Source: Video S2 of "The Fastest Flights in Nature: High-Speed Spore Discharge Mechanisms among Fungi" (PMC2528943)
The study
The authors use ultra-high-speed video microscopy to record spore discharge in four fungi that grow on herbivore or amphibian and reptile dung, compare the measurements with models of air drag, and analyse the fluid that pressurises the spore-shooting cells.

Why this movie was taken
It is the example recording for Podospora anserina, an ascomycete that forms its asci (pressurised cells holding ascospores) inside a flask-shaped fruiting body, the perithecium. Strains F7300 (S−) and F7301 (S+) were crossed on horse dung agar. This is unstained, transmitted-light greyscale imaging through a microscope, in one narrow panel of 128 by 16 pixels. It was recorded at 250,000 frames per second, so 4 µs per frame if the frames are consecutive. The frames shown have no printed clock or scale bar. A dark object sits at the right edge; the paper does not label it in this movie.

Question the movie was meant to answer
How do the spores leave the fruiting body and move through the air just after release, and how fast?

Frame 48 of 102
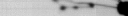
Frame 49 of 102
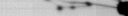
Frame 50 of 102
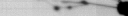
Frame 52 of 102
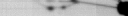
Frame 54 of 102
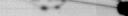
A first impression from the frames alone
The trailing strand looks like a live sap jet that kept flowing about 100 µs after the last spore left. Seen: from about frame 48 to 64 the root of the strand stays straight and nearly as dark, although its far end has been carried away. After breakup, the bead about 140 sheet pixels from the tip at frame 76 moves at a steady ~17 sheet pixels per frame (658, 624, 590, 575 at frames 76, 78, 80, 81, read by eye). At constant speed it would have been at the pore about 8 frames earlier, near frame 68. A passive thread stretched since the fourth body left near frame 40 would give only about 4 pixels per frame at that distance. Inference: the ascus probably kept feeding sap until roughly frames 67-73, and beading began as the supply failed. This changes the notes' picture of a thread only drawn out by the spores. It could also explain why the fourth body is hardly braked. Sap ejected after the last spore would be pressure not spent on spores.

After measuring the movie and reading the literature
Fungal spore gun keeps squirting after last spore
In the one available film of the dung fungus Podospora firing its spores, liquid went on streaming from the fruiting body for about 90-120 millionths of a second after the last visible spore had left, then broke into droplets.

First, what cannot be claimed: there is one Podospora movie and one discharge, pressure is not measured, and flow inside the unbroken strand is not demonstrated directly (moving-pattern test significant in 2-3 of 7 windows, with still bumps only partly explained by pixel aliasing).

When the fruiting body fires, four bodies leave and a thin strand joins the pore to the last. That body is at the pore in frame 40 and flies off at about 13 m/s without braking. A strand merely stretched behind it should thin to 0.63 of its frame-48 width by frame 60. It is still at 0.94. By volume conservation it must have been refilled from the pore; that is inference.

The breakup gives an independent test. Seven of seven beads or ripples move at near constant speed, 6.05 to 2.46 px/frame, at least 2.8 times too fast for passive stretching wherever I place the pore between x=111 and 124, and at least 3.8 times at the visible edge. They trace back to the pore at frames 63.5-68.4. A common-origin fit puts their start at frame 59-60 in every leave-one-out, about 20 frames after the last body emerged. The same fit on five Pilobolus droplets returns frame 157 when launch is at 158, so the method does recognise a column stretched from launch. Liquid therefore still left the visible pore roughly 90-120 µs after the last body, as the first reader proposed.

How it stopped is unresolved. A gradual run-down fits if the exit is the visible edge (Spearman -0.96), but the trend loses significance with a deeper exit, and a quick cut-off about 150 µm inside near frame 60 fits the beads as well. Neither agrees fully with width loss.

Pushed or pulled? A spore dragging this liquid should slow by about 1.5 px/frame each frame and does not. Pressure is likelier, but tethers among the bodies leave the other option open. 'Pressure wasted' and 'why the last body is hardly braked' remain untested.

Other species do not establish generality: Ascobolus partly agrees (about 50 µs of column growth), Pilobolus traces to launch, Basidiobolus has no lasting jet.

The source paper says sap is squirted with the spores and pictures this strand, but Fig 1, Fig 2, Table 1 and text give no later flow. Falling jet speed is known from squirting cucumber. This is a quantified new case of a known kind.

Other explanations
1. Passive thread stretched since frame 40 (about 3%): rejected by 7 of 7 beads and root width. Letting its origin go deep (x=201) lowers the misfit to 1.30 px, still 3.6 times the free fit.
2. Thread drawn out of the ascus by the spores: supplied but not driven (about 15%). Last body does not slow (+0.12 ± 0.06 px/frame²), but it is tethered to the other bodies, and the trailing body is sped up from 1-2 to 4-6 px/frame over frames 44-54, by tether or jet, which I cannot separate.
3. Abrupt cut-off at depth near frame 60 rather than slow run-down (about 50%, a variant within the supply reading, not against it): best single fit to beads; mismatched to width loss.
4. Capillary recoil makes the bead speeds (about 5%): capillary speed ~4.5 m/s matches the slowest beads, but no track is clearly accelerating outward (quadratic terms: 5 of 7 negative, 1 zero, 1 +0.035), and fast beads exceed it.
5. Static strand (about 2%): still bumps at x 83, 89, 91, 96, 99, 104, 108, 111. Some match the predicted pixel-row crossings 83.4, 90.0, 96.5, 103.1, 109.6; others (99) do not, so aliasing is only a partial explanation.
6. Repeated or spliced frames: none found.

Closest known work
Nearest for this organism: PMC2528943 (source, opened): sap squirted with the spores, same strand pictured; no flow after the last body measured.
Nearest in physics: PMC11648854, squirting cucumber (opened, passages): turgor-driven jet whose ejection speed falls about linearly as the fruit empties; ~30 ms, plant fruit, seeds throughout the jet.
PMC4959704, shooting review (opened, passages): spores discharged 'together with the cell sap' by the contracting ascus wall; no post-spore flow in passages read.
Fritz et al. 2013 (apical ring) and Roper et al. 2010: attempted, not in the open collection under the ids tried, so prior treatment there is not excluded.
Left as new: duration and speed of sap outflow after the last body, in one discharge. Nine searches returned no measured equivalent; they cover only open titles and abstracts.

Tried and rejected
Motion inside the intact strand: frames 53-60 p 0.53, 55-63 p 0.04, 58-66 p 0.05, 60-67 p 0.92, 62-68 p 0.13, 64-70 p 0.06, 66-72 p 0.03; off-strand control never significant; without mean subtraction the best speed is zero in 5 of 7 windows. Does not demonstrate flow by itself.
Gradual deceleration: depends on pore position; not claimed as shown.
Pilobolus as a repeat: rejected, its beads trace to launch.
Ascobolus as a full repeat: rejected. In-frame attached column area rises 567 to 656 px² over frames 13-17, then attached column plus shed drops total about 650, 651, 616, 621, 625 in frames 18-22, so no net supply is evident after about frame 17; projected area is not volume.
Earlier fixed-origin fits did not converge; redone in closed form.
Common-origin strain against width loss disagree about threefold.
Volume is order of magnitude only.

